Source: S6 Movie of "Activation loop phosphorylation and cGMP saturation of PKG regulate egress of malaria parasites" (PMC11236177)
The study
The authors replace PKG, conditionally, with versions mutated at known phosphorylation sites in blood-stage Plasmodium falciparum, and test what each change does to the parasite and to the enzyme. Schizonts are the mature stage inside the red blood cell; egress is the release of merozoites from that cell.

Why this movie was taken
It is part of the description of the line pkgT695A. Rapamycin (RAP) switches the parasite from unlabelled wild-type PKG to PKG with threonine 695, in the activation loop, changed to alanine and fused to eGFP. DMSO is the vehicle control. Both kinds of schizont are in the same field: RAP-treated ones are identified by eGFP (green), DMSO-treated ones are seen in DIC (grey) only. Green reports the mutant PKG fusion. According to the methods, DIC images are 10 s apart for 30 min, with fluorescence every 2 min. There is no printed clock; the scale bar's length is not stated for this movie.

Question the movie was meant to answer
Do RAP-treated and DMSO-treated schizonts undergo egress during the recording, and do the two groups differ?

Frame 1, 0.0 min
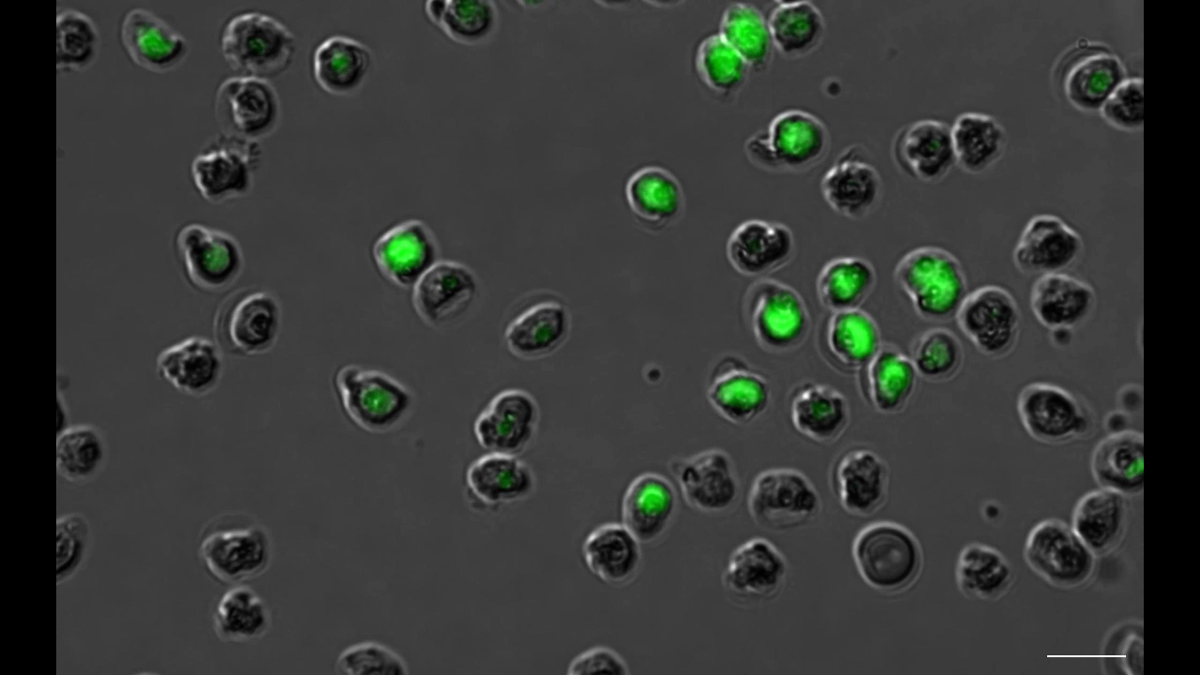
Each infected red cell here holds a mature Plasmodium falciparum schizont, a packet of merozoites enclosed first by the parasitophorous vacuole membrane and then by the host membrane. In work on this parasite, rising cGMP activates PKG, which promotes calcium release and discharge of the protease SUB1 into the vacuole. The vacuole membrane then breaks down, and minutes later the red cell membrane ruptures and the merozoites scatter. The experiment asks whether PKG can still drive this sequence when threonine 695, in its activation loop, cannot be phosphorylated.

At the start, most schizonts are still enclosed: they are compact and lumpy within a defined host-cell outline, and no fans of free merozoites surround them. A smooth, disc-like cell is probably an uninfected red cell. The T695A PKG-eGFP fusion is plainly present in a minority, where it fills much of the parasite mass, so the mutant protein accumulates to detectable levels. DMSO schizonts lie among them, sharing the same medium and timing. Many other cells carry only a faint central signal, which could be low fusion expression or autofluorescence, perhaps from the haemozoin-containing residual body, so I would assign only the bright cells to the RAP group with confidence. One frame cannot show whether any has begun egress signalling.

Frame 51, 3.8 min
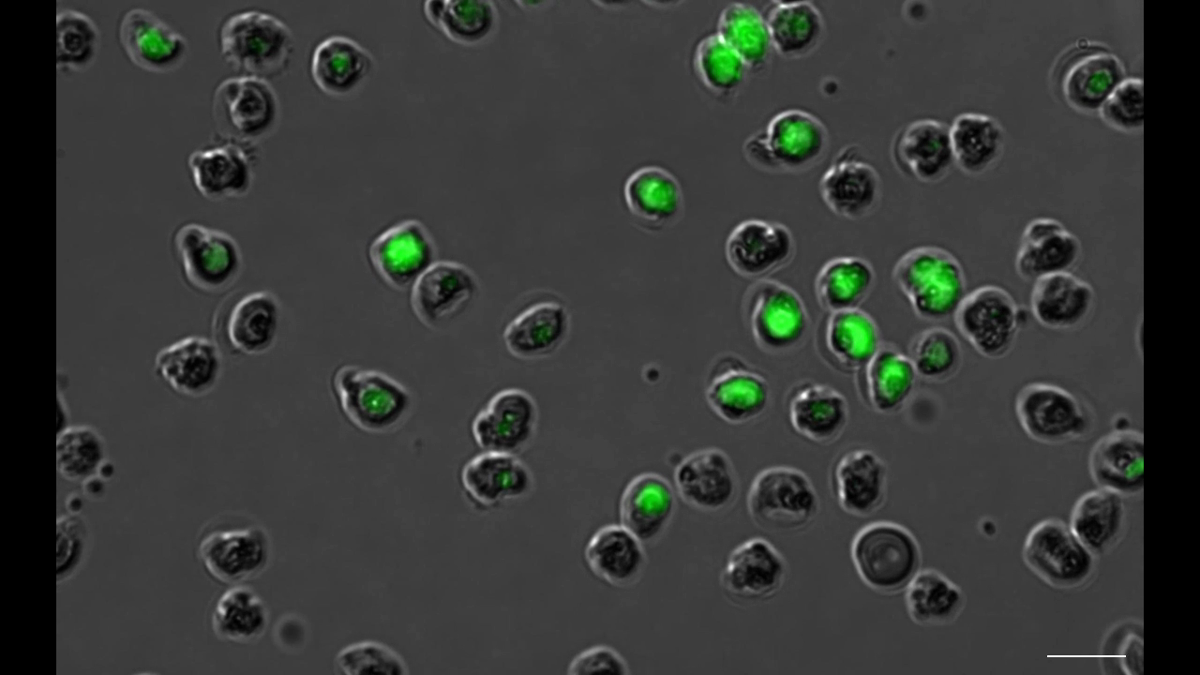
Egress has probably begun just outside the field, but no schizont in full view has ruptured. At about 1.1 min a burst of five or so merozoite-sized bodies appears at once beside a non-fluorescent schizont at the left edge; by about 1.9 min most have drifted out of view and only a few remain, stuck to it or lying nearby. That schizont stays compact throughout, so the bodies probably came from a cell at or beyond the edge. I did not see the rupture and cannot assign it to either group.

The bright T695A PKG-eGFP schizonts all keep their parasite mass and host outline, and the unlabelled ones in full view do too. One unlabelled schizont meets the uninfected cell and rolls along it as an intact packet, which is drift rather than release. Another, touching a bright schizont, changes its outline only slightly, most simply by a small turn.

Under four minutes of intact mutants does not show a block: DIC cannot reveal whether PKG is active or SUB1 has been discharged, and the presumed controls in full view are still waiting as well.

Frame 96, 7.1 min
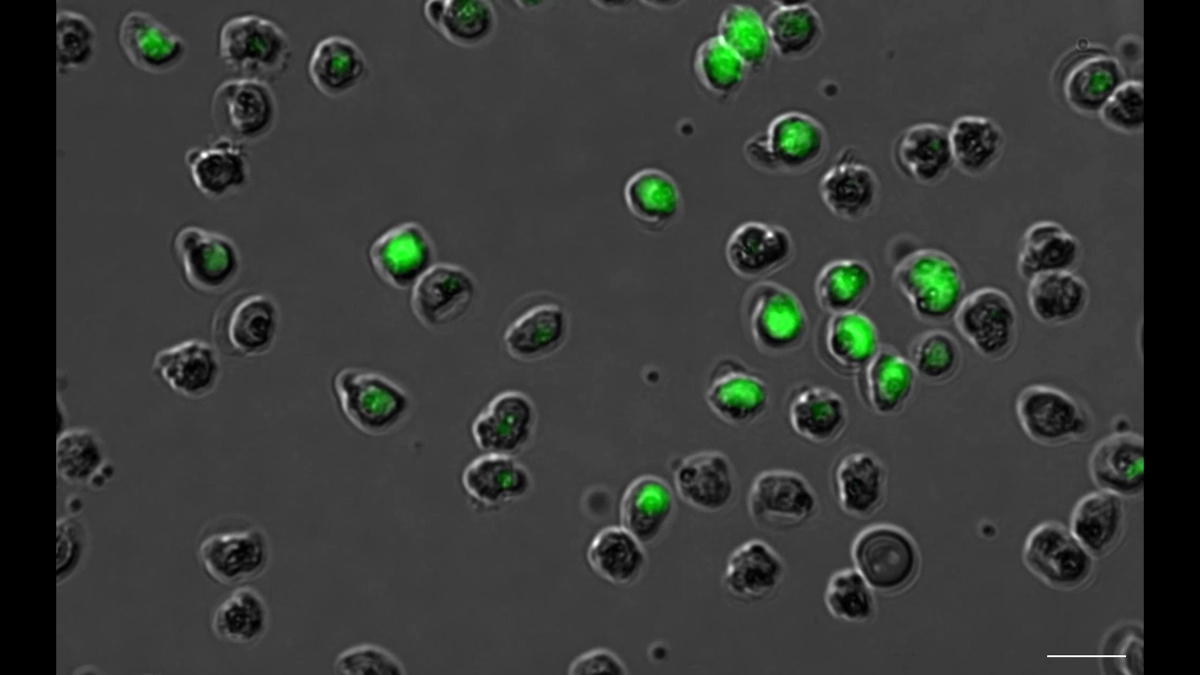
Neither group releases merozoites in full view between 3.8 and 7.1 min, but one unlabelled schizont starts to change inside. The lower member of the pair near the lower left has been a dense, notched mass; from about 6.4 min its parasites shift apart and are rounder and more separately resolved by 6.8 min, within an unbroken host outline, while its close neighbour does not change. This could be loosening of the parasites after the vacuole membrane gives way, a step known from other work to precede host-cell rupture by minutes (PMC11731718); a turn of the cell is the alternative, since DIC does not mark that membrane.

The bright T695A PKG-eGFP parasites keep their mass and host outline and show no such change. The other unlabelled schizonts stay packed. One keeps rolling around the uninfected cell, but its parasites travel together, so it is still an enclosed packet. The few bodies left by the earlier release at the left edge stay where they were.

So the interval does not separate the groups by release. Most presumed controls may not have reached the cGMP rise, or may be in SUB1-dependent steps that DIC hardly shows.

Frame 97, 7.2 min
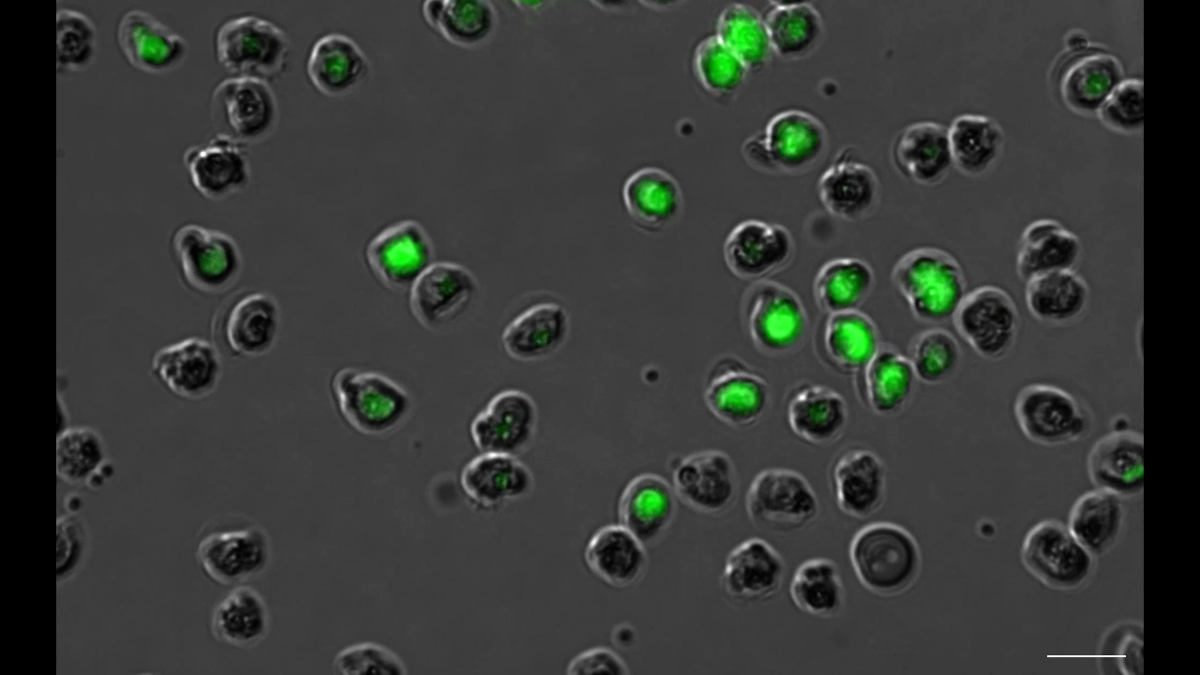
Neither group releases merozoites in this single image step. The unlabelled schizont that had been rolling around the uninfected red cell comes away from it: its parasites move as one compact packet with the outline unbroken and none left behind, so this is passive drift and loss of a loose contact. Rupture would be expected to scatter them at once. The lower-left unlabelled schizont keeps its loosened, rounder parasite mass inside an intact outline.

The T695A PKG-eGFP schizonts stay enclosed. Their fluorescence changes in every cell together, including one whose crescent becomes a fuller patch, because the fluorescence layer is renewed here for the first time since the start. The difference is therefore several minutes of small turns and shifts shown at once, not a sudden movement of the kinase. In the bright cells the signal is the same as at the start or up to about 15% higher, so the mutant protein has not been lost. With most presumed controls still packed too, the step shows no difference between mutant and wild-type PKG.

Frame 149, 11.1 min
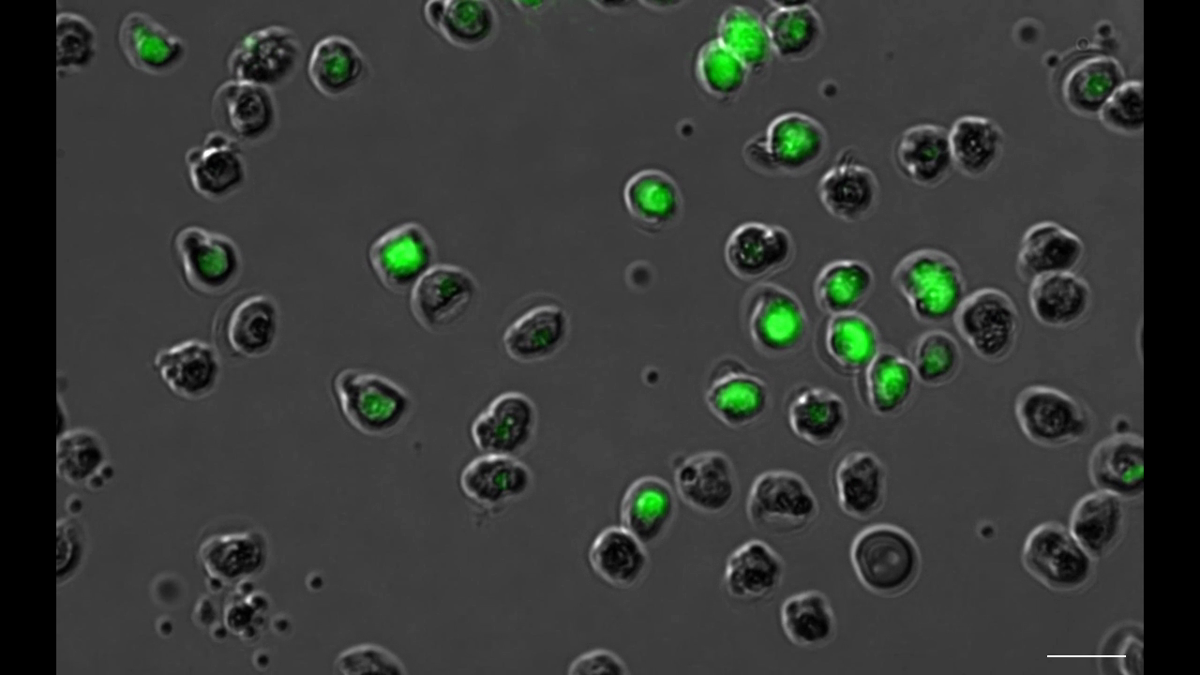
The first egress in full view happens now, in the lower-left schizont without detectable PKG-eGFP, presumably a DMSO control. Its merozoites, separately visible for about two minutes, are still held by the host outline at 8.3 min. In the next image, at 8.6 min, the outline is gone and bodies lie outside; by 9.0 min they surround a dark remnant, probably the haemozoin-rich residual body plus merozoites still stuck to it. Loosening for minutes, then release within one image step, fits vacuole breakdown followed by abrupt host-membrane rupture. Its close neighbour stays packed, so rupture is timed cell by cell.

The upper-left unlabelled schizont begins a similar change. Between 9.0 and 9.8 min its broad, flattened parasite mass draws into a rounder, granular one and stays that way, without releasing merozoites. Rounding of the vacuole is an early, calcium-dependent egress step in other work (PMC11731718), so this cell has probably started, though a turn may contribute. Its small fluorescent patch was recorded before the change and says nothing about it. Loose bodies near the upper right from 8.6 min have no visible source.

All bright T695A schizonts remain enclosed. Egress is possible under these conditions, but one rupture among many intact presumed controls cannot show that the mutant is blocked.

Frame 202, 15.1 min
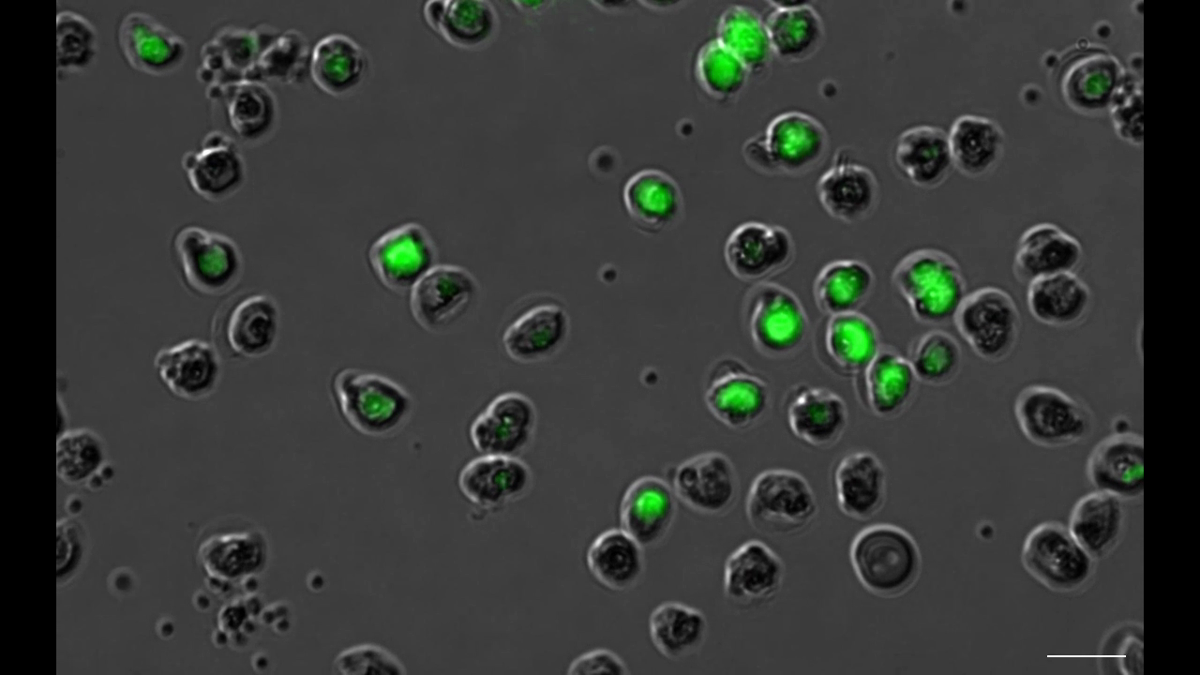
Two more schizonts without bright T695A PKG-eGFP egress, presumably controls. One, cut off by the right margin, is smooth until about 12.8 min, loosens by 13.1 to 13.5 min, and is a ragged cluster of merozoite-sized bodies without a host outline by 14.0 min. The other is the upper-left schizont that had rounded: it stays a granular packet for about five minutes, swells slightly at 14.6 min, and by 15.1 min its merozoites spread in clumps between intact neighbours. A lasting granular state followed by abrupt release favours vacuole breakdown before host-membrane rupture; natural egress in other work takes about 6 min on average between those two events (PMC11731718). DIC does not prove it here. The faint patch over the released clumps was recorded before they moved, so it does not locate anything in them.

The detached unlabelled packet only drifts along, intact.

All bright T695A schizonts stay enclosed. The pattern leans toward delayed or impaired egress in the mutant, but most presumed controls are also unruptured, and the counts remain small.

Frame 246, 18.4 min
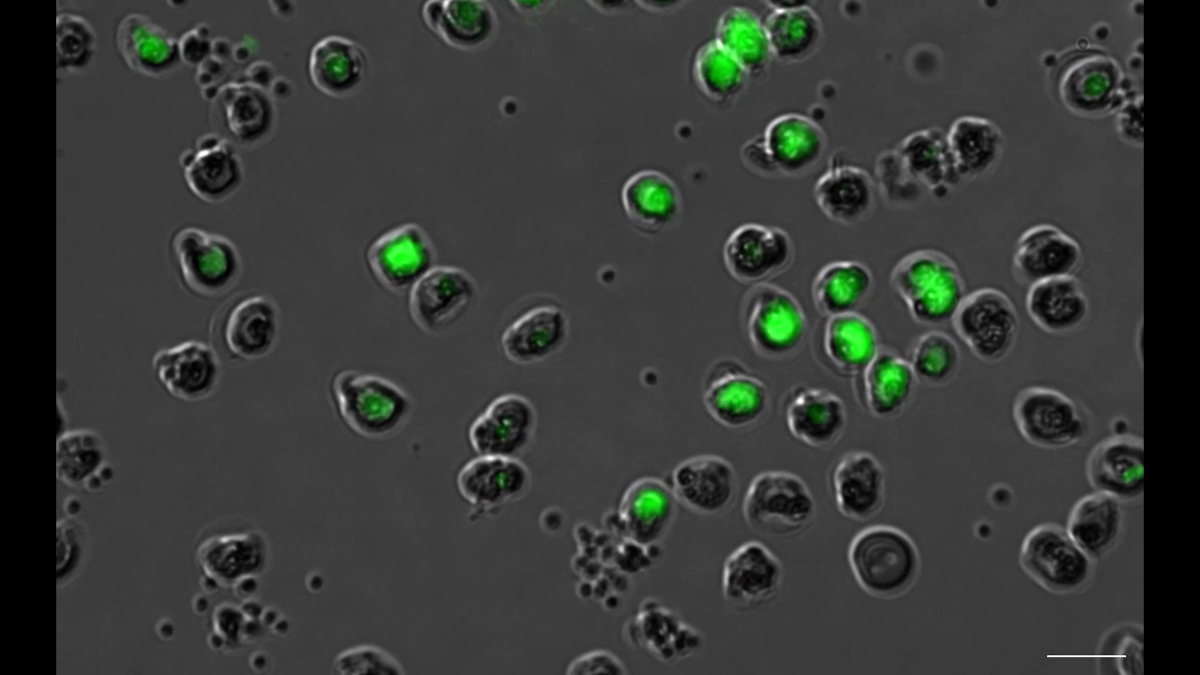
Egress now picks up among presumed controls. The packet that had been rolling and drifting is the first: its parasites become lobed by 16.5 min, its smooth outline is lost by 16.9, and a body comes free at 17.3. The rest stays a rosette, so it has probably ruptured with merozoites still adhering. A schizont touching a bright T695A PKG-eGFP one is compact at 16.9 min, has lost its outline by 17.3, and by 18.0 has spread merozoites around a dark remnant; it loosened little beforehand, so a long granular stage is not always visible. An unlabelled member of the upper-right pair draws into a smaller, lobed mass at 17.6 min and sheds merozoites by 18.0, while its partner stays packed.

The bright schizont stays enclosed although merozoites burst free against it, so shared medium or contact does not set the timing; each parasite probably does so through its own cGMP-PKG signalling. All bright schizonts still hold their parasites, strengthening the case for delayed or impaired egress with T695A. Many unlabelled cells also remain intact, and DIC cannot locate the blocked step.

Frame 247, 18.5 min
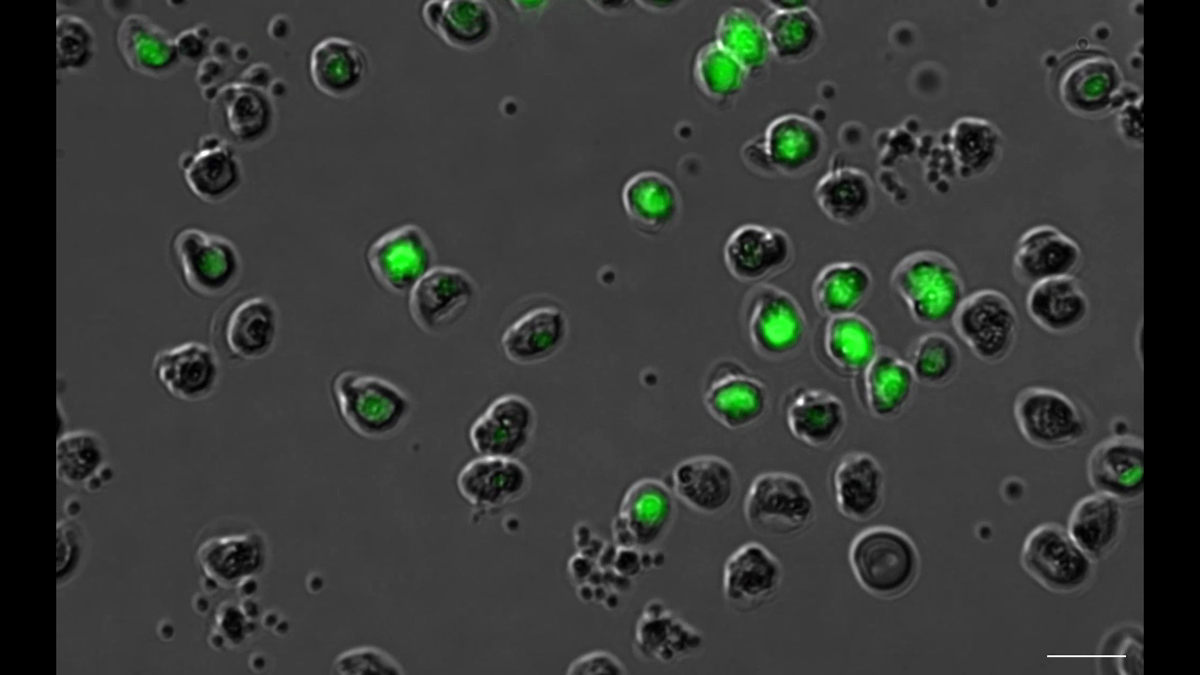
The unlabelled schizont of the upper-right pair, presumably a control, finishes scattering. One image earlier a dark mass still had bodies at its edge and blurred ones beside it. In this single step most of that mass breaks up: separate merozoites and small clumps lie across more than a cell's width, leaving one dark clump. So fast a scattering fits opening and curling of the host membrane at rupture, as known from other work (PMC11731718), better than slow drift. The touching partner stays packed, again pointing to timing set within each parasite.

Fluorescence is renewed at this moment, and the ruptured cell's faint central signal is gone, as is that of the upper-left cell that opened earlier. The exact time of loss is unknown, but unruptured cells keep theirs. The signal is therefore released or dispersed with egress rather than fixed in the remnant, which argues against a residual-body source.

The lower cluster loosens little, so its merozoites probably still adhere. Every bright T695A PKG-eGFP schizont remains enclosed, and its renewed signal is about 0.9 to 1.2 times the starting level, so the mutant enzyme is still present while presumed controls around it open.

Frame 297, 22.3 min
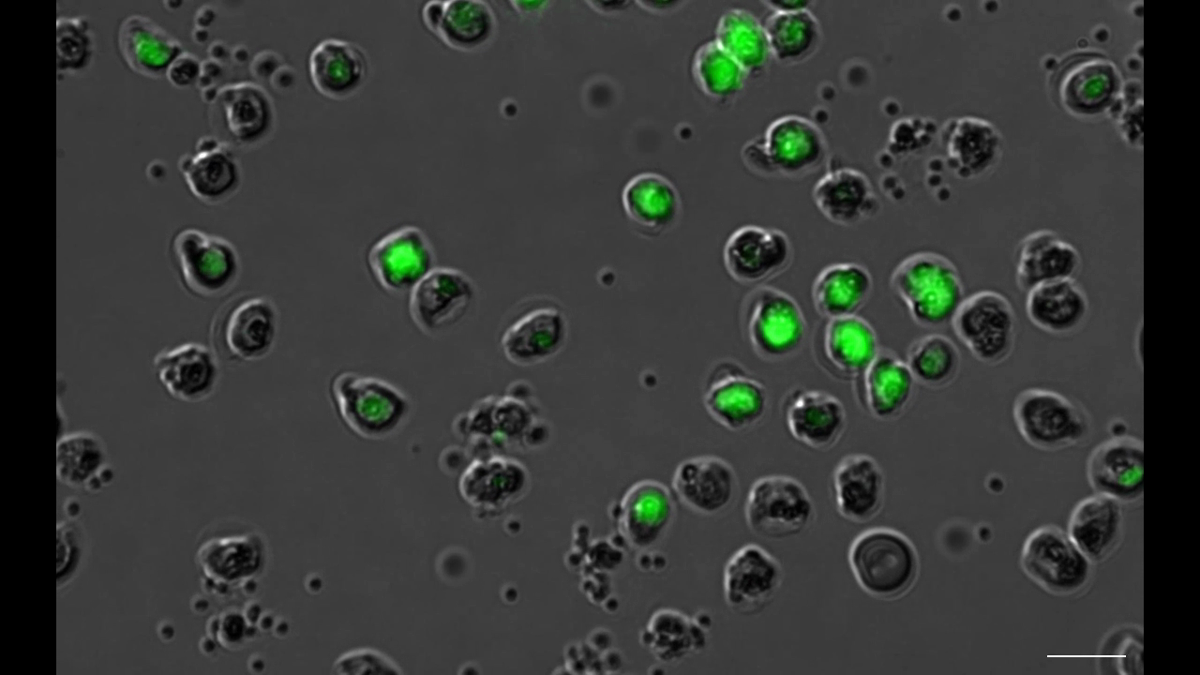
Two more schizonts without bright T695A PKG-eGFP, presumably controls, egress. The first, cut off by the lower margin, is smooth and whole at 20.7 min; by 21.0 its outline has gone and merozoite-sized bodies lie there, so it opened within one image step with no visible warning. The upper member of the stacked pair is a stable, elongated packet until 21.0 min. At 21.4 its parasites have drawn into a rounder, lumpier mass, by 21.9 merozoites are outside, and by 22.3 they surround a central clump. Rounding shortly before rupture fits loss of the vacuole membrane and a weakening host cytoskeleton, both known from other work, though DIC cannot separate them. Its partner stays packed. The faint spot over the remnant was recorded before rupture and cannot show what the remnant retains.

The lower cluster remains clumped, so its merozoites probably still adhere.

Every bright schizont stays enclosed. The difference between groups widens, favouring delayed or impaired egress with T695A, though many unlabelled schizonts also remain intact and the mutants could still egress later.

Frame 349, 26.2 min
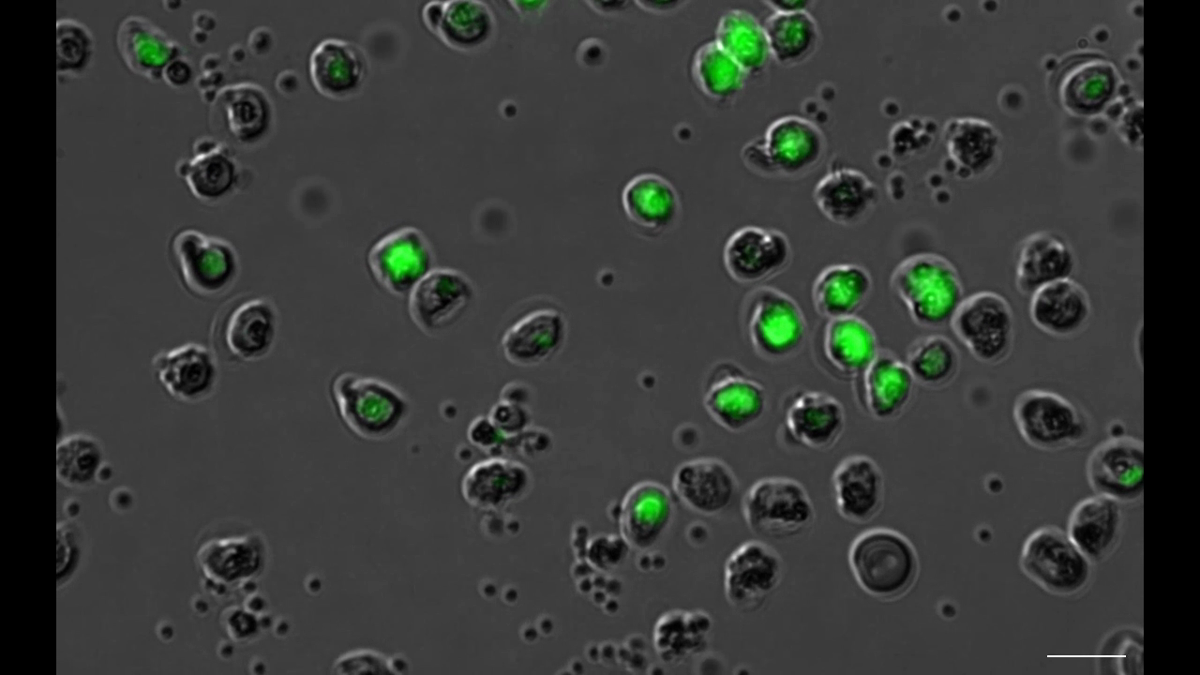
No further schizont in full view clearly ruptures over these four minutes. The activity is the aftermath of earlier release. The upper schizont of the stacked pair loses its crowded mass by about 24 min, leaving a few clumps larger than single merozoites, while separate bodies, some out of focus, drift nearby. Rupture was abrupt but this separation is slow, probably because some merozoites still adhere to each other or to membrane remnants. The faint spot among the clumps has not been re-imaged since before that cell opened, so it is no evidence that fluorescent material stays in the residual body. The partner stays packed. The lower cluster still holds together, with its merozoites more distinct.

Loose merozoites lie beside a bright T695A PKG-eGFP schizont, but the uninfected red cell shows no visible invasion.

Every bright schizont stays enclosed. Because the presumed controls also pause, this interval extends the period without mutant egress without widening the difference in egress counts.

